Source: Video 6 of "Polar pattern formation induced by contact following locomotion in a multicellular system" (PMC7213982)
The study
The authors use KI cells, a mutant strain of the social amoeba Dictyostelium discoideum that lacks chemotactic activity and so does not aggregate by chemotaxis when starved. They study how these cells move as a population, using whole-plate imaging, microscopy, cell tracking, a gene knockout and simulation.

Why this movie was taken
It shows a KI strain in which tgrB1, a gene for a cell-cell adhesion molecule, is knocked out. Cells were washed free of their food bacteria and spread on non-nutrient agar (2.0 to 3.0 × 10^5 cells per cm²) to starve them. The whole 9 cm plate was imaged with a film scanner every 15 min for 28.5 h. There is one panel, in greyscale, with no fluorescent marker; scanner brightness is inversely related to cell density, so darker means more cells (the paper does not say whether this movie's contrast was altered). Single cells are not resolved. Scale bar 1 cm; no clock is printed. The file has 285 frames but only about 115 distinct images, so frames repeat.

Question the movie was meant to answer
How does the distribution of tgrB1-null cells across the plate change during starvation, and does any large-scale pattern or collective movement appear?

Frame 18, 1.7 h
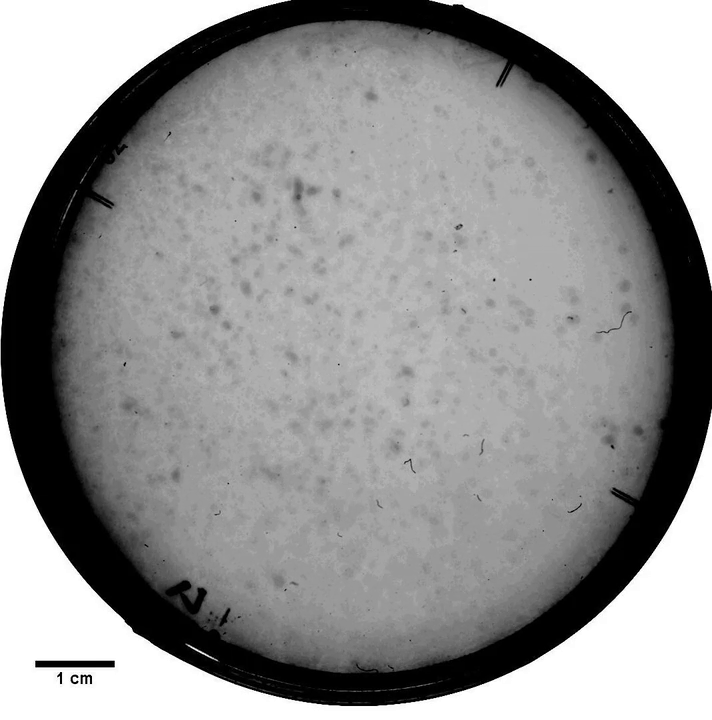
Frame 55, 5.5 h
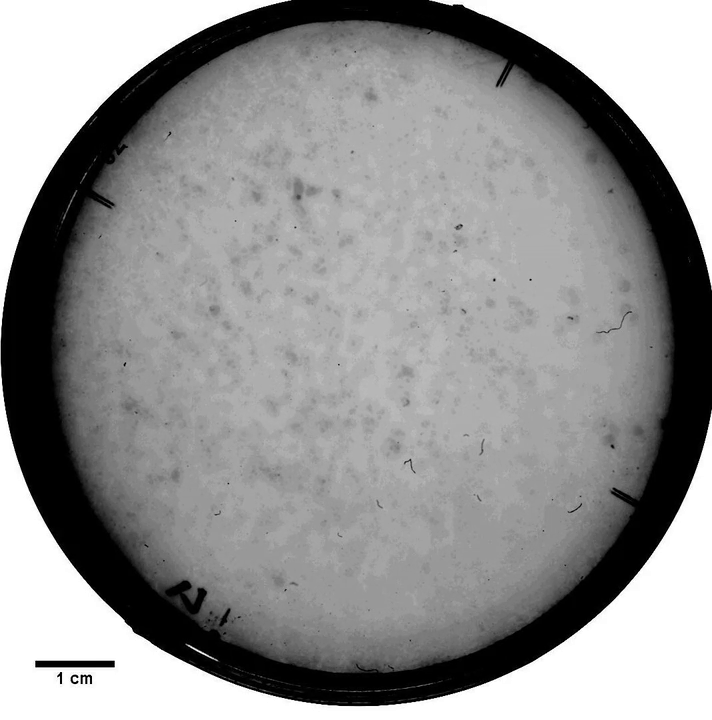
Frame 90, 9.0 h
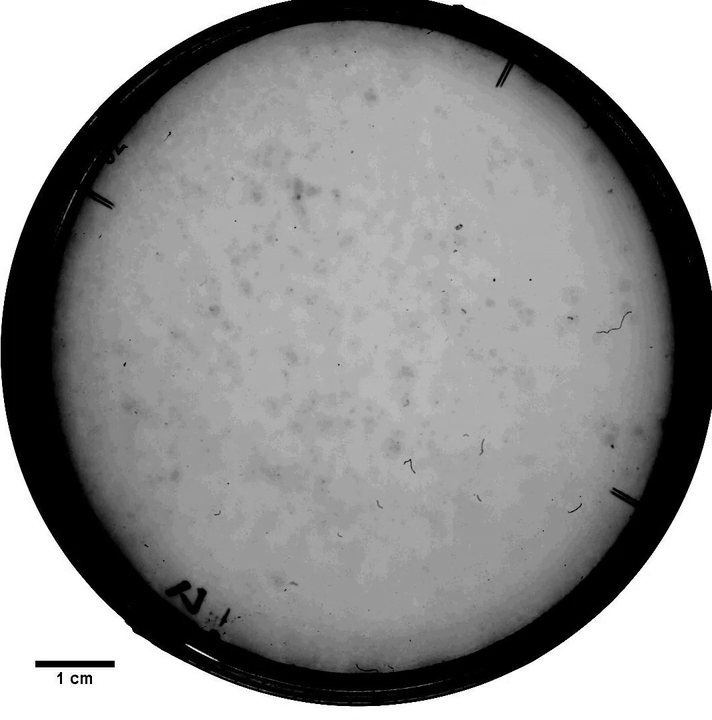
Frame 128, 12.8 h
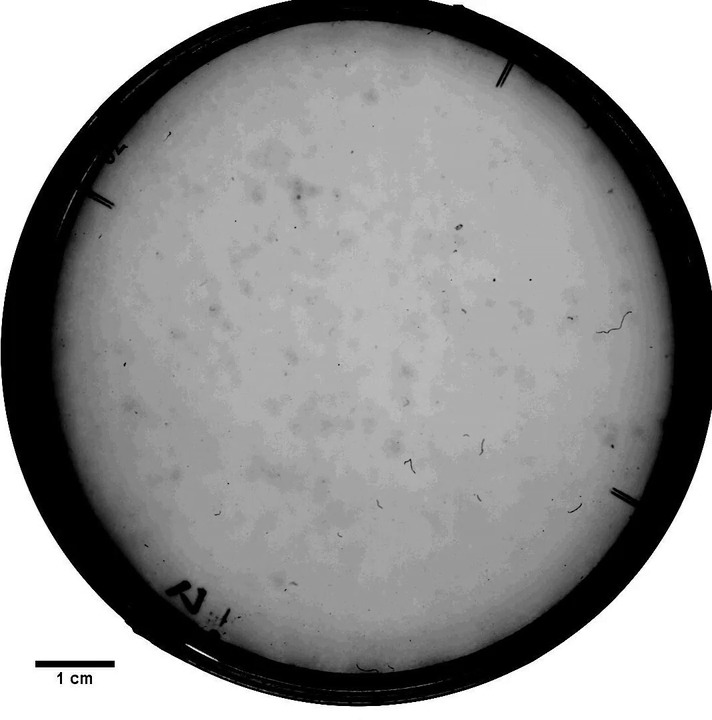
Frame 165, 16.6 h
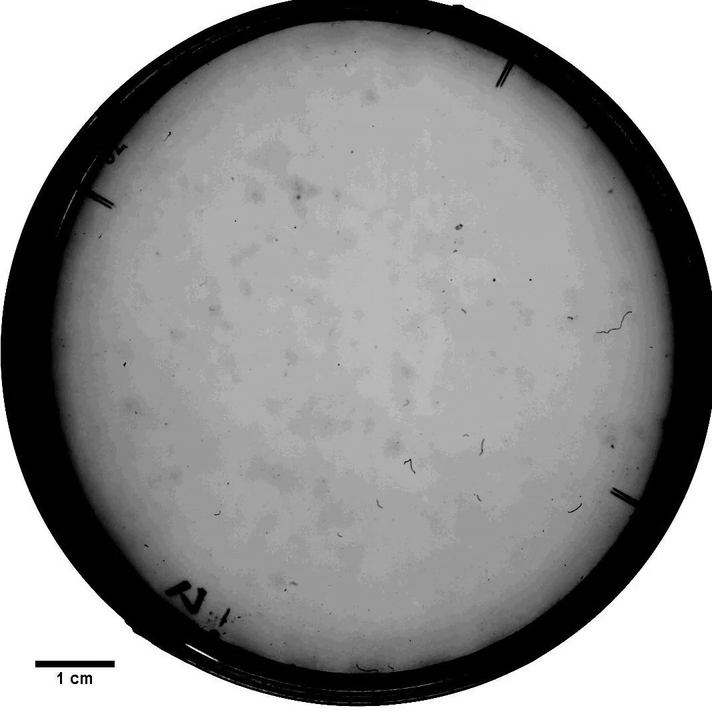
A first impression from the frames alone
No density difference grows into a travelling or lasting structure in tgrB1-null KI cells during 28.5 h. Seen: after the first hour or so the plating patches stay at their sites and mainly pale. No strand, arc, band, front or mound appears at any sampled time. Earlier notes record that the parent KI plate forms dark strands redrawn within an hour over the same period. Inference: TgrB1 contact probably supplies the feedback that turns chance encounters into shared direction when chemotaxis is absent. Differences in density, starvation age or survival between plates remain possible.

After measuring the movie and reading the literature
Without TgrB1, starved amoebae form no travelling bands
In the one plate filmed, starving amoebae that cannot chemotax and also lack the adhesion protein TgrB1 never made the moving bands of their parent strain, as the authors already reported; why is only partly tested.

Missing tests first: no rescue of tgrB1, no tgrC1 knockout in KI and no matched side-by-side plates were found, so the cause stays untested. What follows rests on one mutant plate, one parent plate and one microscopic movie of each.

Starved KI cells cannot chemotax, yet they gather into dense bands that sweep across a plate. The first reader saw no such structure in cells lacking TgrB1. That is correct. In four time windows, 0 of 67 mutant tiles showed movement sustained in one direction for three scans, against 15 to 25 of 25 parent tiles. Isolated 'moving' steps occur in 2-7% of mutant tile-steps without consistent direction, as noise would give. Parent bands planted in mutant frames are still found at one tenth of their contrast and lost at one twentieth, leaving aside compression. The mutant pattern matches itself at 0.93 after an hour, while the parent's is redrawn. The microscopic mutant movie also has no band and little local alignment, although that flow measurement lacks a valid null.

'Stay and pale' needs narrowing: 15 of 51 patches were darker at 4 h than at 1 h, but none from 12 h; 43 of 50 were still in place at 4 h and 18 of 36 at 12 h.

The interpretation is partly supported. Mutant contacts usually break within 300 s and following is rare, with similar velocity autocorrelation. Against it, the paper's own phase diagram makes bands without following when alignment is strong, and the rare lasting mutant contacts have an angle histogram like KI's. Mutant flow speed was about half the parent's, which may reflect disorder or slower cells. The Methods show unmatched plates: parent 5e5 cells/cm2 from one bacterial medium, mutant 2-3e5 after liquid culture and another medium. The mutant density is inside the stated band-forming range, so this weakens the inference without overturning it.

One side point, inferred: the average patch fades without broadening, slower to spread than freely wandering cells should be, and rounding does not explain it. Leftover bacteria or failing cells are possible, but 10 of 46 patches did broaden by 8 h, and nothing identifies the material.

The source paper states the absence of bands outright, with these movies as evidence, and makes the same inference with the same caution. Earlier work had proposed adhesion as the basis of KI waves. The finding is true and already published; only numbers and a caution about controls are added.

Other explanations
1. Density or growth history. For: Methods give 5.0e5 cells/cm2 and about five days on 5LP plates for the parent macroscopic plate, but 2-3e5 (Results), axenic HL5 then about two days on 1/3 SM for the mutant. Against: stated band-forming range 1-4e5 includes the mutant density. A crude unvalidated blob count gives about 5.0e5 in Video 7 and 4.0e5 in Video 2: not too sparse, but possibly too dense, since excess density blocks the structures in KI-5. About 15%.
2. TgrB1 acts through development or signalling rather than contact following. For: TgrB1/TgrC1 also signal; carA, gpaB and acaA nulls barely form the structures. Not excluded. About 12%.
3. Immobile or dead cells. Against: autocorrelation, and Video 7 image correlation at 15 s is 0.20 against 0.15 in Video 2. Limit: normalised autocorrelation does not compare absolute speed, and flow speed in Video 7 was about half that of Video 2 (0.88 against 1.78 px per frame), although such flow underestimates disordered motion. About 6%.
4. Bands hidden by display or compression. Against: spike-in seen at 10% contrast, no stripe in the Video 7 kymograph. About 2%.

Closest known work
Nearest: PMC7213982 (source, opened): same result, same movies, same interpretation. Left as new: only numbers (0 of 67 tiles, detection limit, patch fading) and the note on unmatched controls; no new biology.
PMC3725511 (opened, passages): same parent bands; proposes EDTA-insensitive end-to-end adhesion; cAMP-signalling mutants barely form bands; tgrB1 not found in the passages read.
PMC4404348 (opened, passages): TgrB1/TgrC1 adhesion and signalling, tgrC1-null arrest at loose aggregate; chemotactic cells, no bands.
PMC13710842 (opened, passages): KI spirals by alignment; adhesion not required in its models; no tgrB1 mutant passage returned.
PMC11088635 (search listing only): tgrB1 and altruism; different question.
Fujimori et al. 2019 and Kida et al. 2019: cited by the source for TgrB1 in CFL and in KI entry into slug tips; not opened.

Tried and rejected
Weak hidden bands: none above about 10% of parent contrast at 5-8.5 h. Travelling stripe in Video 7: none in the kymograph. Simple diffusion of patches: poor fit to the mean patch, with the counter-counts given above. Optical-flow null from unrelated frames: failed, order 0.85-0.88 against 0.33-0.50 in real pairs. First version of that script returned nothing. Re-encoding spiked frames as video: not done. Blob count: not validated against hand counts.

